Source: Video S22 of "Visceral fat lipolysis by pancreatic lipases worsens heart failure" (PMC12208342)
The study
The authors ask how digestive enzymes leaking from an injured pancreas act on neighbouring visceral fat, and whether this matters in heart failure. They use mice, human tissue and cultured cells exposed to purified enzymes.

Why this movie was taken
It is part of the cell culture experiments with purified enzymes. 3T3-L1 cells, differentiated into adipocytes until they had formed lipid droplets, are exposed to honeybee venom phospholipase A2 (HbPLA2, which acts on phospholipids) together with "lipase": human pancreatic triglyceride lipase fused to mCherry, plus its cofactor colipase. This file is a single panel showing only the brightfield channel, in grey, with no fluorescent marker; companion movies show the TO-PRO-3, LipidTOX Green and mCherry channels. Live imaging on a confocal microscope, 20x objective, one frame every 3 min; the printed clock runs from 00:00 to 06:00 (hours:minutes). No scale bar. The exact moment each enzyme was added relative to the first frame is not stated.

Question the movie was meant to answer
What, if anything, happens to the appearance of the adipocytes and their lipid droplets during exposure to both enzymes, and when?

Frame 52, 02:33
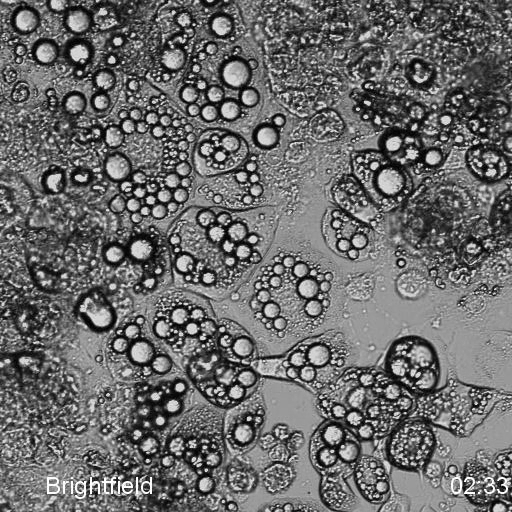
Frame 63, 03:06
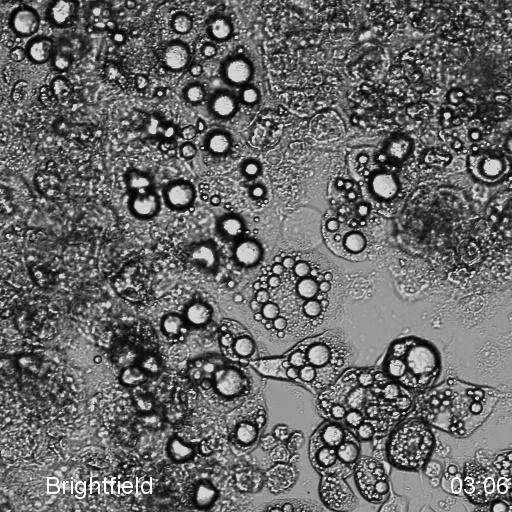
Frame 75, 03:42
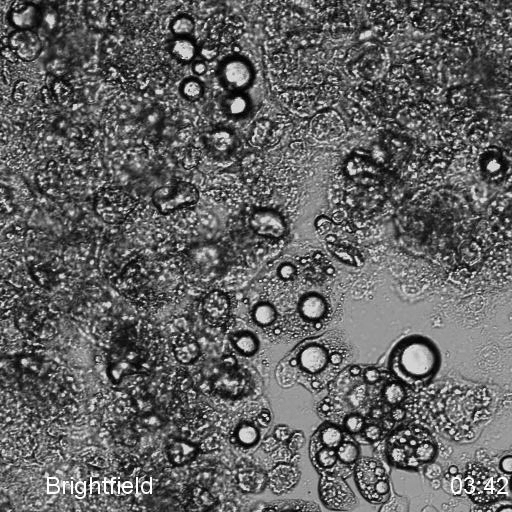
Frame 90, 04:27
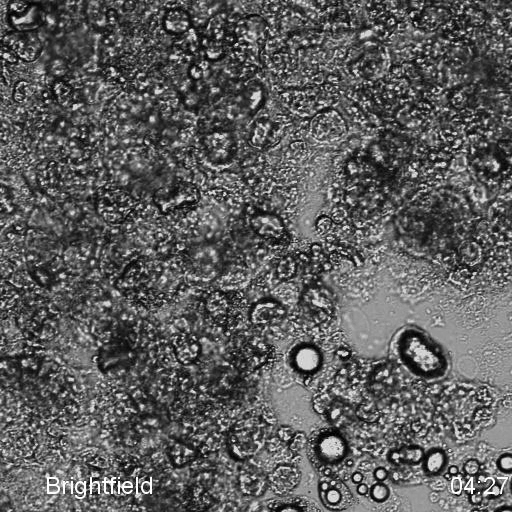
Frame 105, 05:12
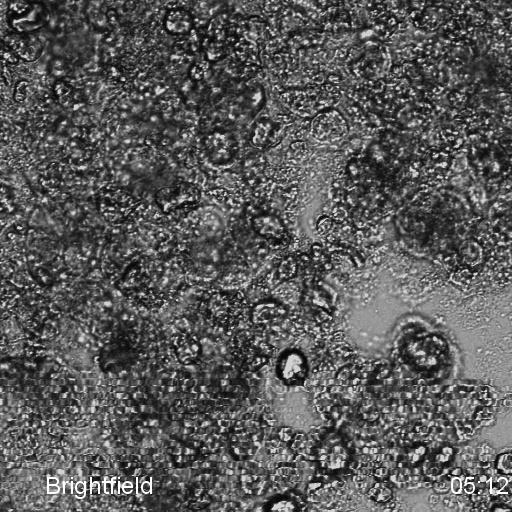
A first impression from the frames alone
Abrupt droplet fusion before the membrane is detectably open. Seen: a ring of droplets stable for over three hours becomes a few large drops between about 03:15 and 03:24. The notes' companion readings place TO-PRO-3 entry near 03:51 and strong lipase signal near 03:57. Inference: something smaller than detectable lipase alters the droplet coats through a closed or barely leaky membrane; candidates are fatty acids, lysophospholipids, calcium entry that activates the cell's own phospholipases, PLA2 itself, or perilipin loss. The sudden onset suggests a threshold. A host-cell calcium response deserves separate testing because it would make fusion partly the cell's own act.

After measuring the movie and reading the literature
Fat droplets merge before labelled lipase enters cells
In fat cells attacked by a phospholipase and pancreatic lipase, droplets were seen merging in two neighbouring cells before a DNA dye or labelled lipase was displayed filling them; what triggers the merging was not tested.

What was not tested comes first. Fatty acid, lysophospholipid, calcium and droplet-coat proteins are not measured in any movie, and the lipase display is clipped. The cause is therefore inference.

The event is real. In the target adipocyte a steady ring of droplets merged pair by pair from 03:15 to 03:39, and the lipid dye shows the same mergers. It is a 24-minute cascade. A neighbour did the same. Nuclear TO-PRO-3 is displayed only from 03:42, and lipase rises strongly from about 03:45-03:57, so the stated order holds for displayed signals. A small increase of mCherry over the nucleus (20 to 34) in the hour before fusion goes against complete exclusion.

The bright lipase front reached this cell's edge as fusion began. By automatic counts in 15 cells, droplet loss came with at most 4% of the cell above the lipase threshold in 9; dye came after loss in 10, before it in 4, and at the same frame in 1. These counts do not separate fusion from hydrolysis. Loss tracked front contact (rho 0.89), but two cells lost droplets before contact, and both follow the same sweep.

Controls constrain the cause. In one field without active lipase, 27 of 30 dye-positive nuclei kept more than 70% of nearby droplets an hour later; 3 did not, and a few late mergers occur. Figure S17 with inactive lipase, apparently the same field, keeps separate droplets at eight hours. In that field, membrane opening and phospholipase did not suffice for wholesale fusion, which weakens phospholipase, perilipin loss or calcium as sufficient causes. Active lipase appears necessary, but this rests on one control field.

The orlistat field cuts the other way. One cell touching the lipase mass fused at frames 72-75, before lipase spread inside from frame 80, yet with nuclear dye rising during fusion. There the membrane was not closed, and fusion occurred despite the inhibitor.

I put lipase products acting ahead of the enzyme at about 50%, undetected lipase inside at 35%, and the rest on contact, phospholipase or calcium, and imaging.

The passages and Figure 7 that I saw attribute droplet loss to lipase entry and do not describe fusion or its order. Drug-induced rapid droplet fusion is known (PMC3009727). What remains new is the order of events in this enzyme model. Unsaturated lipase data, and enzyme-free medium from digested fat with and without albumin, would decide it.

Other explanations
1. A little active lipase is already inside, below display level, and acts directly. 35%. For: clipped display; mCherry over A's nucleus rises 20 to 34 before fusion; in the orlistat cell red/yellow spots lie at the contacted edge during fusion. Against: the whole-cell median is flat, the nuclear value falls during fusion (34 to 18), and no nuclear TO-PRO-3, a much smaller molecule (established knowledge), is displayed until 03:42.
2. PLA2, lysophospholipid, perilipin loss or calcium entry alone is sufficient. 6%. Against: 27 of 30 dye-positive nuclei without wholesale nearby droplet loss, Figure S17, and the paper's report that HbPLA2 releases perilipin-1. For: 3 of 30 and a few late mergers. Calcium was not measured; a helper role is open.
3. Contact with, or mechanical effects of, the spreading fat/soap/debris front. 8%. For: timing in A, and the orlistat cell touching the red mass. Against: B and F lost droplets before measured contact.
4. Focus shift or droplets overlapping in depth. About 1%. Against: pairwise mergers with persistent larger products in two channels.

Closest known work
PMC3009727 (Murphy et al. 2010), opened in passages, is the nearest: droplets rarely fuse at steady state, but high concentrations of H-89, ML-7, propranolol or SR 59230A trigger rapid homotypic fusion, suspected to be biophysical. Same: pairwise fusion into larger spheres in living cells. Differs: synthetic agents and no extracellular lipase; oleate-loaded cells did not fuse under control conditions, which counts against modest fatty acid alone. Left as new: the order of events (fusion before displayed lipase filling) in an enzyme model of fat necrosis.
PMC12692553 and PMC10866454: openings only; phospholipid composition and droplet coalescence.
PMC12208342, the source, opened: attributes droplet loss to lipase entry. Searches 25, 26, 30-32, 35, 36 returned nothing showing fusion ahead of lipase entry; abstract-level search only.

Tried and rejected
First ROI was centred too low; replaced in a check. Circle-Hough sizing missed the largest drops after frame 69, so volume conservation is untested. Automatic timing is unreliable for cells with 4-8 droplets: onsets for F, K, N and P in a check were implausibly early and changed; J never scored. TO-PRO-3 as a clean membrane clock: at frames 70-121, 75-84% of above-threshold pixels lie on LipidTOX-positive fat against 9-17% by chance, so the bright 03:51 signal is mainly droplet-located; faint nuclear signal starts at 03:42. My earlier statement that dye came first in two ROIs was wrong: it is 4 of 15, with one tie.

